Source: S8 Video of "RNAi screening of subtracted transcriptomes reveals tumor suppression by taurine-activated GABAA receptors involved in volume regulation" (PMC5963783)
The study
The authors look for genes that stop mouse embryonic fibroblasts (MEFs) proliferating without anchorage, and test how the cells respond to taurine, drugs acting on GABA A receptors and hyposmotic shock.

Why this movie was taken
It shows DKO RASV12 MEFs (lacking pRb and p107, expressing oncogenic RAS V12) that had been cultured without anchorage in methylcellulose, then isolated and exposed to taurine (500 µM in the figure legends; the methods print 500 mM). Green is calcein-AM, a dye labelling the cytosol of living cells. By the general imaging method, cells sit on poly-D-lysine-coated coverslips in a continuously perfused chamber, with one image every 25 s; 120 frames would be about 50 min if none were dropped. Single panel; no clock or scale bar is visible in the two frames supplied. The frame at which taurine arrives is not stated. The caption says non-adherent, although cells in the first frame look spread; the time between isolation and filming is not given.

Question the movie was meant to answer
What, if anything, happens to the shape of these cells and the distribution of the dye during taurine exposure, and when?

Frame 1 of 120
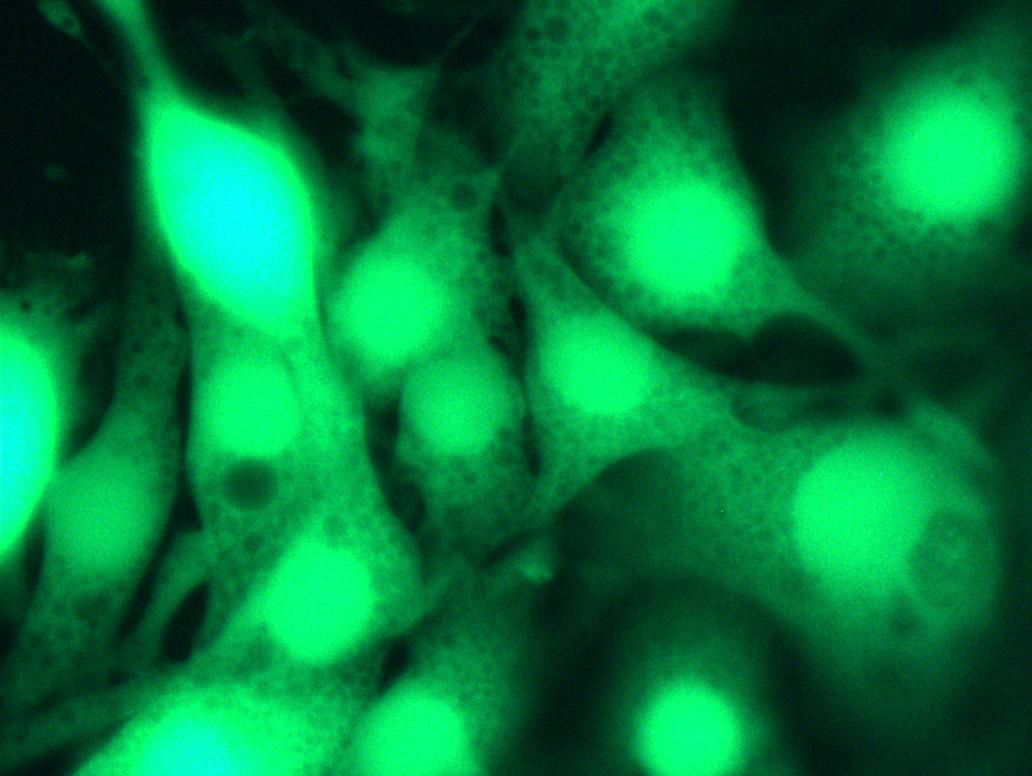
These are fibroblasts that lack the cell-cycle brakes pRb and p107 and carry oncogenic RAS V12, and they were recently grown without anchorage. Their esterases cleave calcein-AM into a charged dye that an intact plasma membrane retains, so all the labelled cells here are alive and sealed. Cell volume normally depends on balanced ion and water fluxes. Taurine could disturb that balance: in other cells it is an osmolyte taken up with Na⁺ and Cl⁻, and it can open GABA A receptor chloride channels. Volume change, blebbing or dye loss would each point to a different response.

For now the cells are spread and elongated, with tapering processes and overlapping neighbours, so they have probably re-attached since leaving methylcellulose. Calcein fills the cytoplasm and is brightest over the smooth, oval nuclei, where it can enter through nuclear pores, few organelles exclude it and the cell is thickest. Around the nuclei, organelles and vesicles exclude it, giving a finely mottled cytoplasm. One cell holds a larger dye-poor vacuole beside its nucleus, and another a big rounded inclusion against its nucleus; RAS-driven macropinocytosis is one possible source. The brightest spindle-shaped cell is probably thicker or more heavily loaded. No clear blebs are visible, but this frame cannot show whether taurine has arrived.

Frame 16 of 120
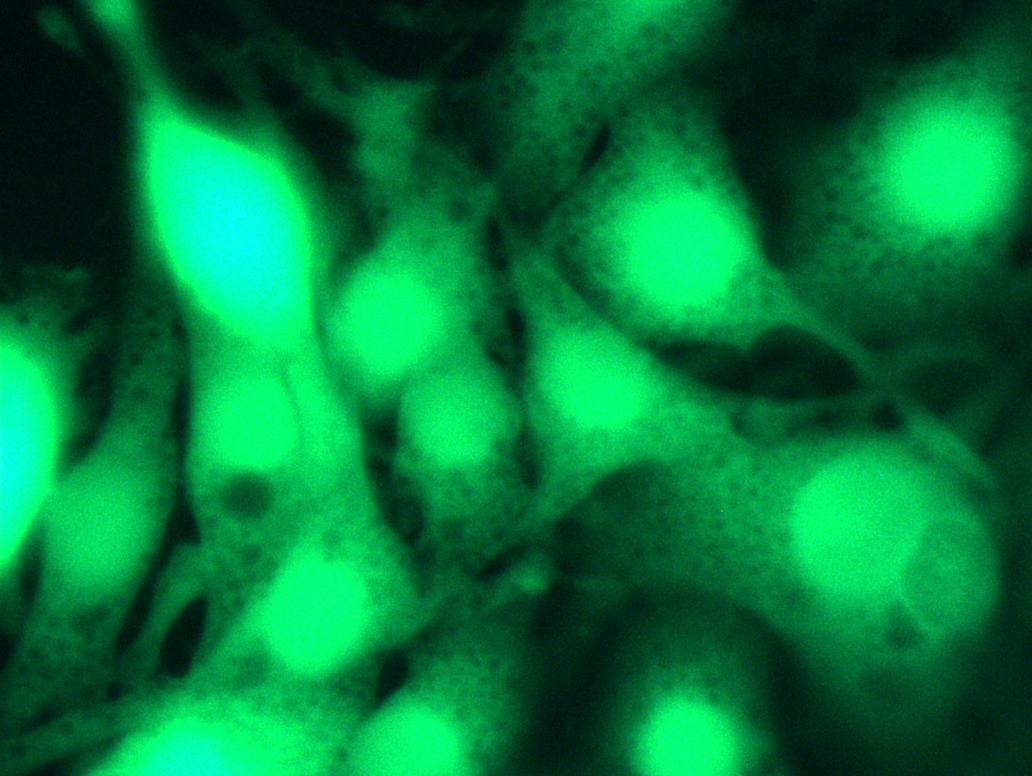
The cells are holding their volume and membrane integrity over these roughly six minutes (if no frames were dropped). Nuclei and cell bodies keep their size, the tapering processes stay extended, no blebs form, and no cell loses its calcein. All the cells shift together, which is stage drift rather than migration. If taurine is already present, it has not yet caused visible swelling or shrinkage; ion and water fluxes may still be balanced, or the drug may not have arrived.

The exception is the large cell's inclusion, whose calcein signal rises by about a quarter and becomes smoother while the host's nucleus and cytoplasm stay almost constant. Either the inclusion is gaining dye, for example by its own esterases cleaving calcein-AM, or more cytosol is now blurred over it as focus drifts. Because its neighbours do not brighten with it, a separate compartment filling is possible, but its identity remains open. The narrow gaps beside the large cell look at most slightly more open, which a small focus change could also explain.

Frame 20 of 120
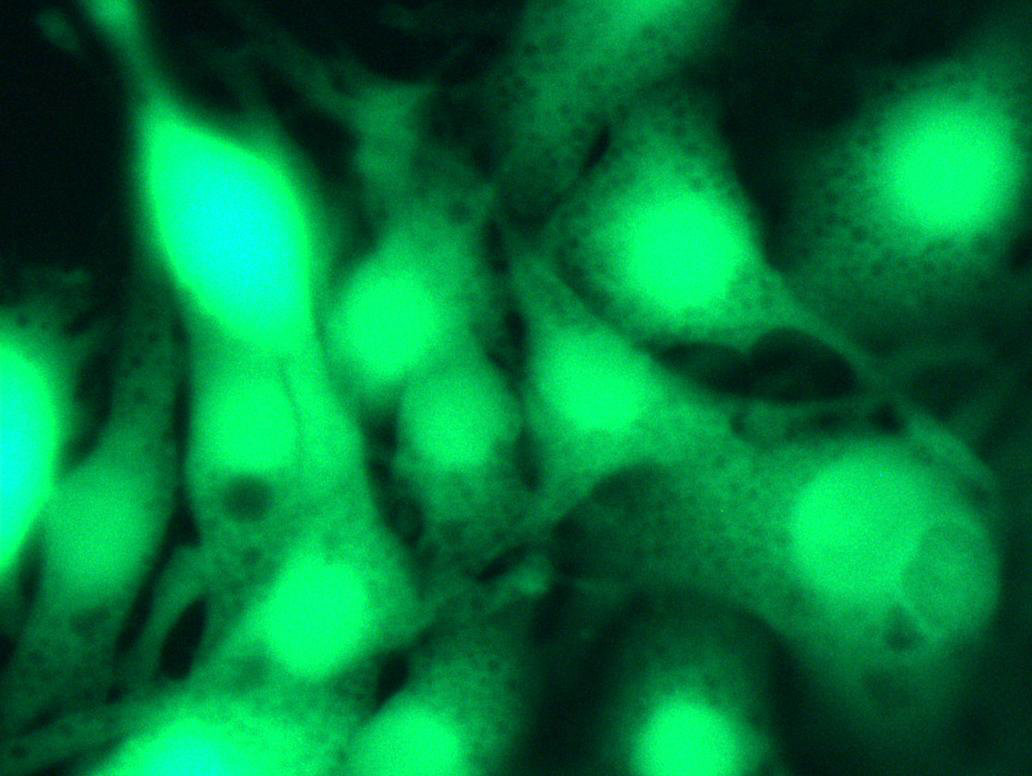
The cells are still holding their volume over these four frame intervals, about 100 s if none were dropped. Cell bodies and nuclei keep their outlines, neighbours stay in contact, the tapering processes remain extended, and no blebs appear. Calcein stays inside every cell, with only slight brightness flicker, so there is no sign of membrane rupture or of the dye being diluted by a large water influx.

The dye-poor vacuole beside one nucleus and the inclusion in the large cell also keep their size, so neither compartment is visibly filling or emptying. The gaps beside the large cell do not clearly widen further, which gives no support to a progressive retraction of its margin. If taurine is already present, any chloride or water movement is either too small to show in these flat outlines or is being compensated; a change in cell height could still be missed.

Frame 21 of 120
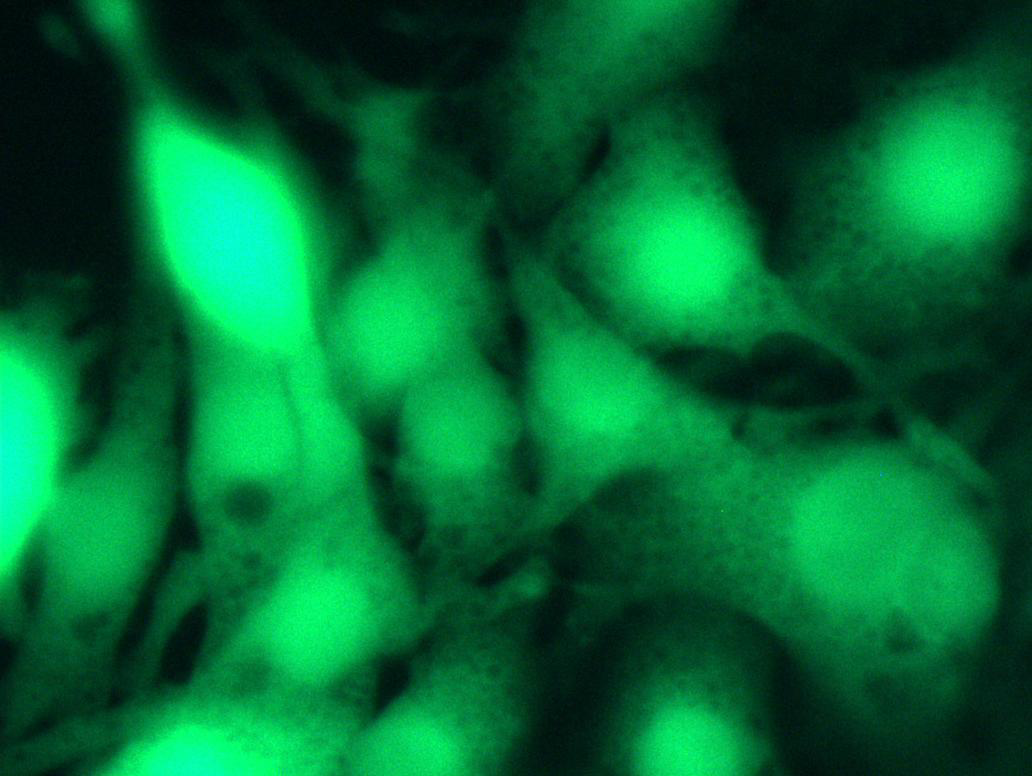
The cells show no clear volume response in this single interval of about 25 s. Calcein signal falls by about 13% over the whole field at once: cytoplasm loses roughly 10–15%, several nuclei about 20%, and the large cell's inclusion only a few percent, so its border almost disappears against the dimmed nucleus. Nuclear edges soften and cytoplasmic vesicles blur slightly, but cell outlines, processes and the gaps between neighbours keep their shape, and no blebs form.

Dye loss through damaged membranes would probably start in individual cells and would not strike every cell equally within one interval. Water entry could dilute the dye, but should not blur nuclear borders while leaving cell margins fairly crisp. A common step together with a small shared shift of all the cells fits a change of focus toward the thin basal parts of the cells, probably with weaker illumination. A solution switch could have jolted the chamber, but that is a guess and does not date taurine's arrival.

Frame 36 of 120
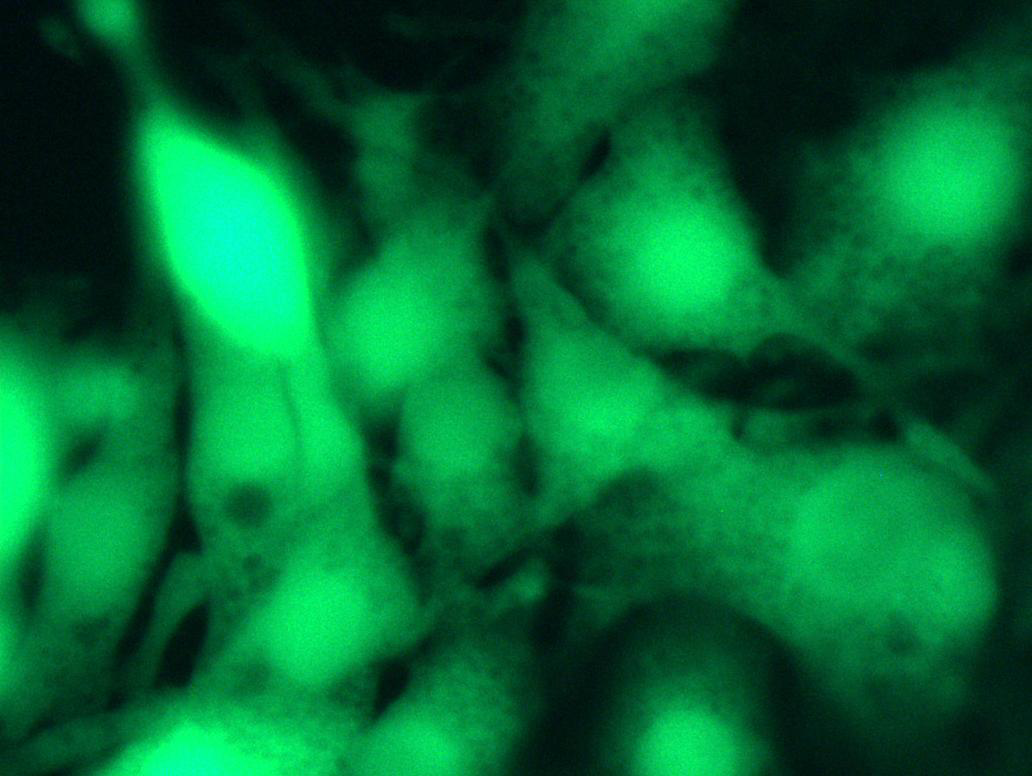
The bright cell at the edge of the field is losing calcein signal while it pushes out a lobe. Over about six minutes (if no frames were dropped), its body dims by about a third, against a few percent in the equally bright spindle-shaped cell, while its visible outline keeps the same width. From about frames 26–28 a broad, blunt, calcein-filled lobe bulges from its side and closes over the gap next to its neighbour. Dye moving into the lobe, dilution by entering water, thinning of the body or a slow leak could each lower the signal; a bleb-like lobe beside a fading body would fit early membrane and cortex failure, but its link to the body is partly hidden by glare.

Elsewhere, the cytoplasm of the large cell and several neighbours brightens relative to their nuclei, softening nuclear borders further, and the inclusion becomes as bright as the nucleus it abuts. Simple dilution by water would not do this. Thicker cytoplasm around the nuclei could, but so could a focus change. The vacuole keeps its size and every visible cell retains dye. One failing cell cannot establish a taurine response.

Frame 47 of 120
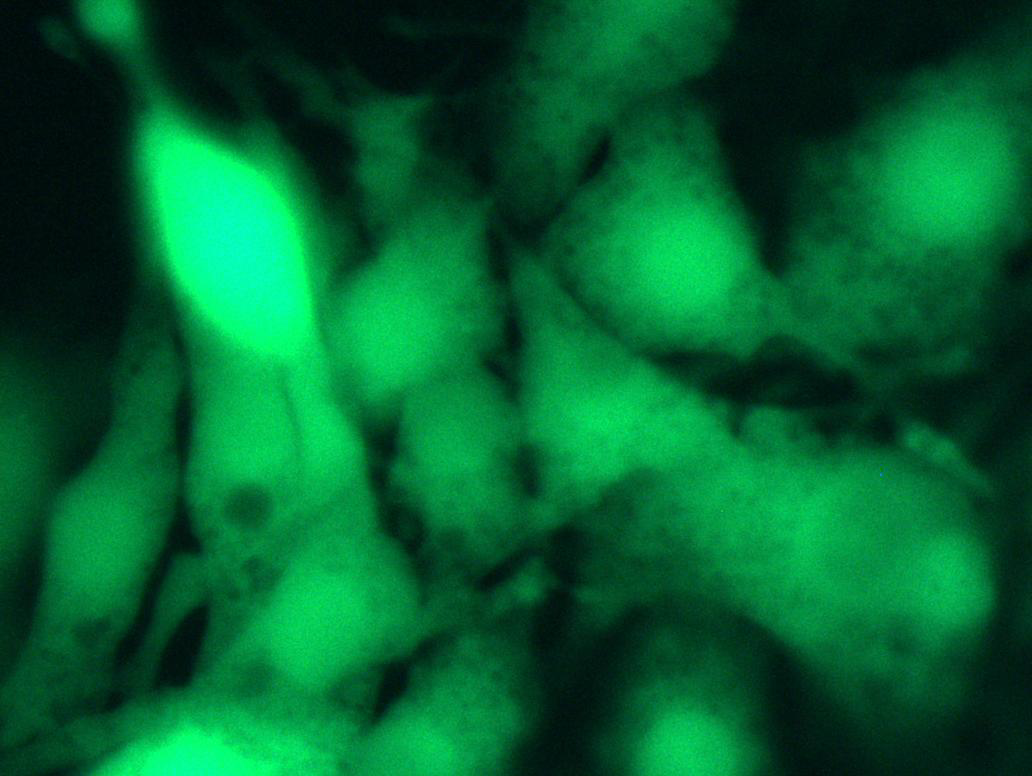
The bright cell at the field edge is losing its calcein, most probably through a breached membrane. Its signal drifts down through frame 40, drops by nearly a fifth in one interval at frame 41, then falls by about a tenth per interval, so that it halves again within about two and a half minutes (if no frames were dropped). The lobe fades in step with the body, as expected if one connected cytosol is draining. The outline does not shrink or slide away, and a faint remnant stays in place. Detachment would probably move or refocus the cell, so leakage explains this better, although the field edge hides most of the body.

The neighbour it overlapped keeps its shape, its margin now uncovered, so this is not a general loss of membrane integrity. Elsewhere cells remain spread and the vacuole keeps its size. In the large cell the nucleus keeps dimming while the inclusion holds its signal, so the inclusion now outshines the nucleus beside it and stands out again as a bright body. Small lumps along the large cell's upper margin stand out more, possibly ruffles, though focus could contribute. One cell's loss cannot be assigned to taurine.

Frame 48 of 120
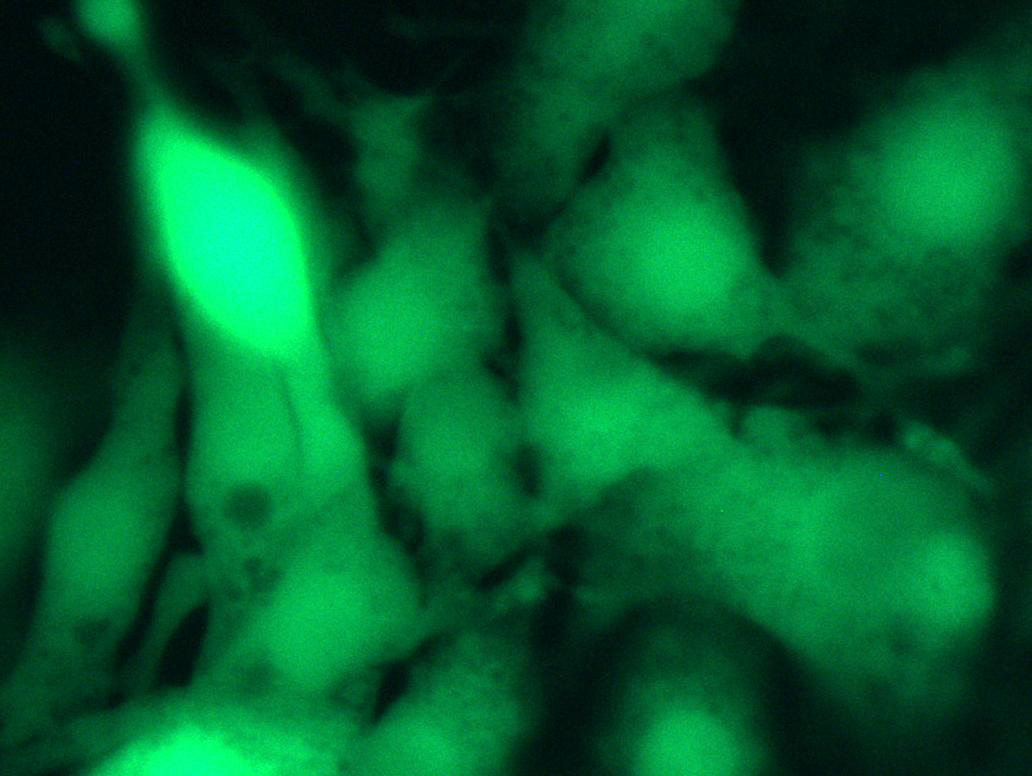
The remaining cells keep their shape, contacts and dye over this single interval of about 25 s. Calcein signal drops by about 7% in nearly every cell at once, bright and faint areas in the same proportion, but cell outlines, the gaps between neighbours and the dye-poor vacuole stay the same size. Water entry large enough to dilute the dye this quickly would probably widen cell bodies or narrow those gaps, and membrane leakage would be expected to start in individual cells. The step is far larger than the usual change between frames, and its uniformity points to a change in illumination or exposure rather than to the cells.

The leaking cell at the field edge has not been followed by a second one: its former neighbour remains spread and filled with calcein. That weakens the idea of a rapidly spreading membrane failure, although one interval is too short to exclude a slower taurine response. The lumps along the large cell's upper margin barely change, so active ruffling is not evident here.

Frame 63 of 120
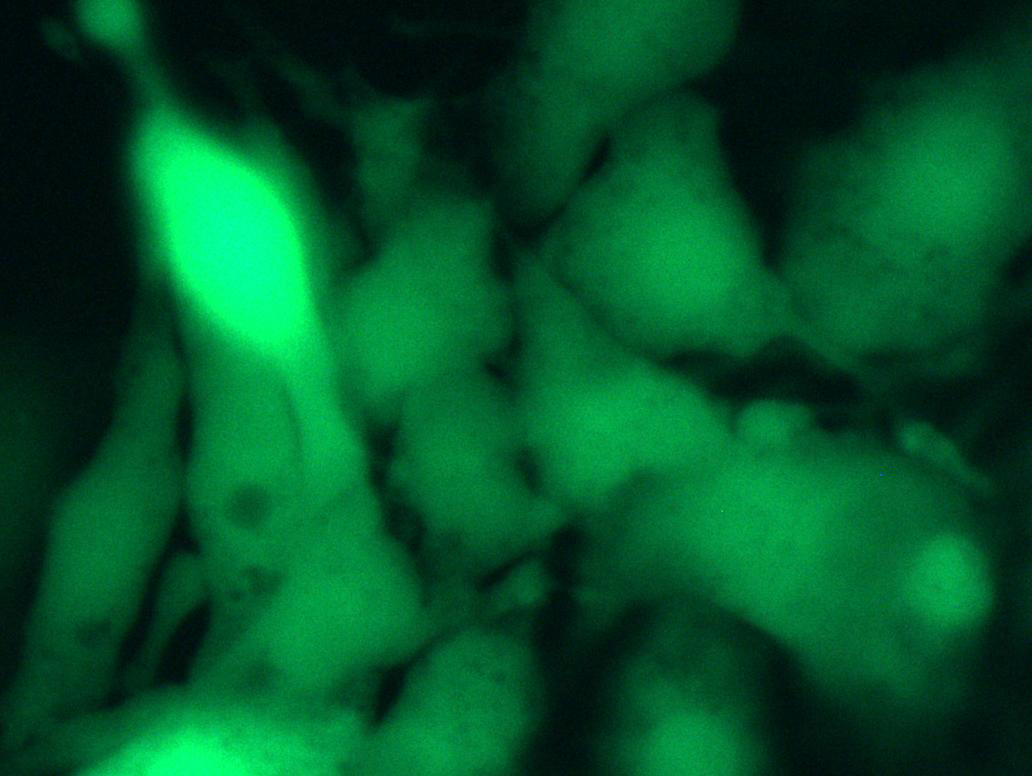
The cells are losing the contrast between nucleus and cytoplasm gradually over about six minutes (if no frames were dropped), and slow swelling is now a serious possibility. Calcein dims over most nuclei while the surrounding cytoplasm stays comparatively bright and loses its mottling; in the large cell the nucleus falls by nearly a fifth as its cytoplasm rises by about a tenth. Several cell bodies look fuller, and the narrow gap between the upper cells partly closes. Water entry would probably dilute the dye, thicken the cytoplasm around the nuclei and spread the organelles apart. Focus drift could also soften nuclei, but many cell margins stay crisp, so it explains this less well than before.

The large cell's inclusion is now its brightest, most sharply outlined body, because it keeps nearly all its signal while the nucleus beside it fades. Its dye therefore does not follow that of the host, which suggests a membrane-bound compartment. The lumps along the upper margin become smoother and more bleb-like, with modest growth, which weakens my ruffle reading. The vacuole keeps its size, and these cells retain calcein, arguing against rupture. Taurine-driven chloride and water uptake is possible, but its arrival remains undated.

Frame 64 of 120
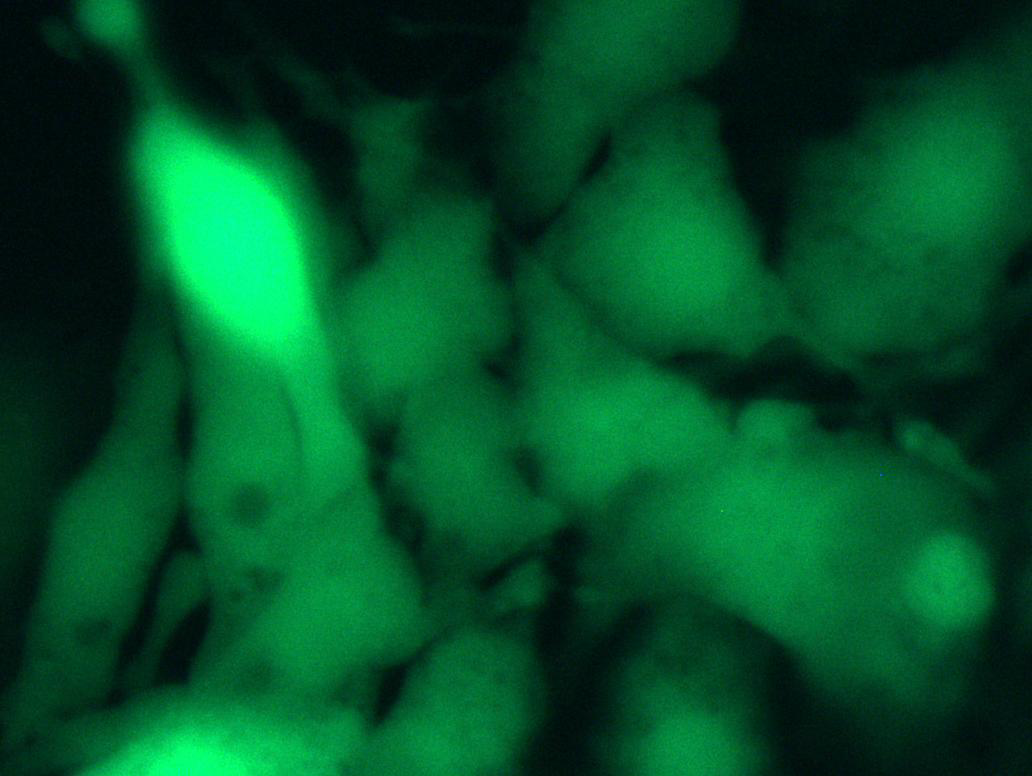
The cells hold their shape, contacts and calcein over this single interval of about 25 s, so the slow swelling suspected earlier does not visibly advance. Dye signal drops by about 5% in nearly all cells together, in nuclei and cytoplasm alike, while cell outlines, the narrow gaps around the small central cell and the dye-poor vacuole keep their size. Dilution by water would be expected to widen cells or close gaps, and probably to differ between cells, so lamp or focus flicker explains this step better.

The large cell's inclusion dims only in step with its surroundings and shows slightly clearer internal texture, and the bleb-like lumps on the upper margin do not grow. Fine detail sharpens a little around the large cell but softens on the opposite side of the field, so a slight change or tilt of focus is likely. Focus therefore contributes to the loss of texture I linked to swelling, though gradual volume gain is still possible. No cell shows rupture.

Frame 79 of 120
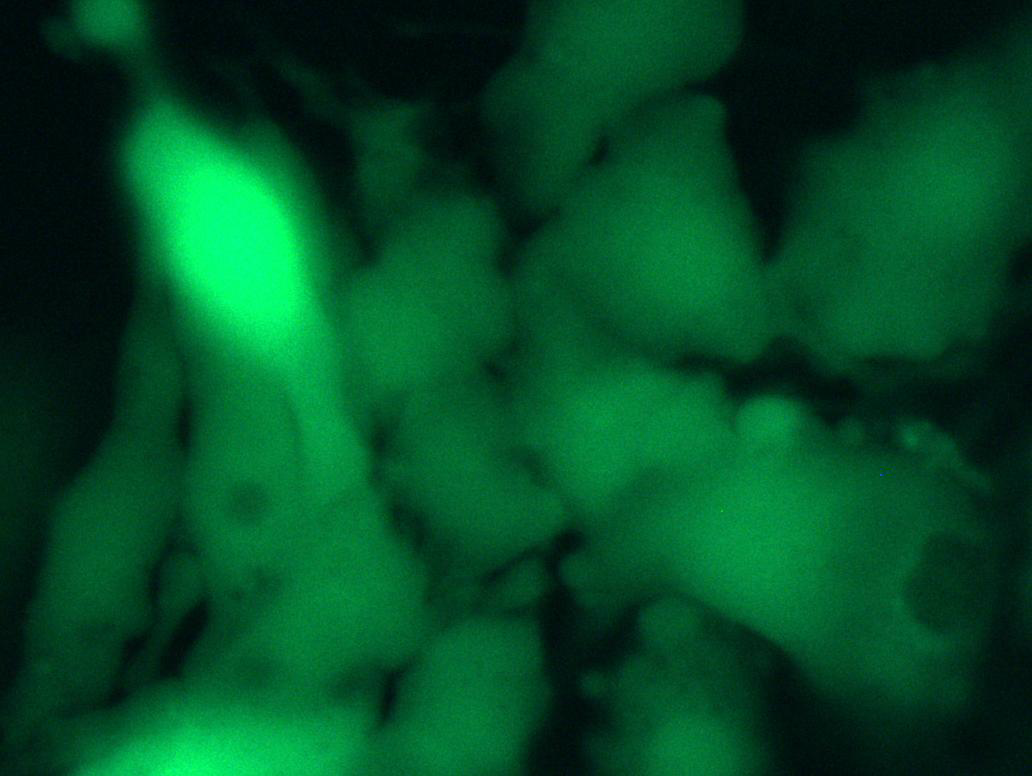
The large cell's bright inclusion abruptly empties its calcein between frames 71 and 74 (about 75 s if none were dropped), about a third of the signal going in the first interval, and leaves a dark space of similar size while the surrounding cytosol stays labelled. A nucleus would refill from the cytosol through its pores, so a separate membrane-bound compartment fits best: probably an engulfed cell whose own membrane ruptured, or else a dye-filled vacuole that opened to the outside. The host did not rupture, and its cytosol does not visibly brighten, so where the dye went is unclear.

Elsewhere, slow swelling gains support. The slit between two upper cells shrinks to a small hole, neighbouring margins round out, and cytoplasm loses mottling. The large cell's main bleb becomes rounder and smaller ones appear beside it, while rounded bulges emerge on its tapered end and on the cell below by frames 77–79. Water entry probably raises pressure that pushes weakly anchored membrane off the actin cortex, although actomyosin contraction alone could also cause blebs. Softer focus contributes, and taurine's arrival remains undated.

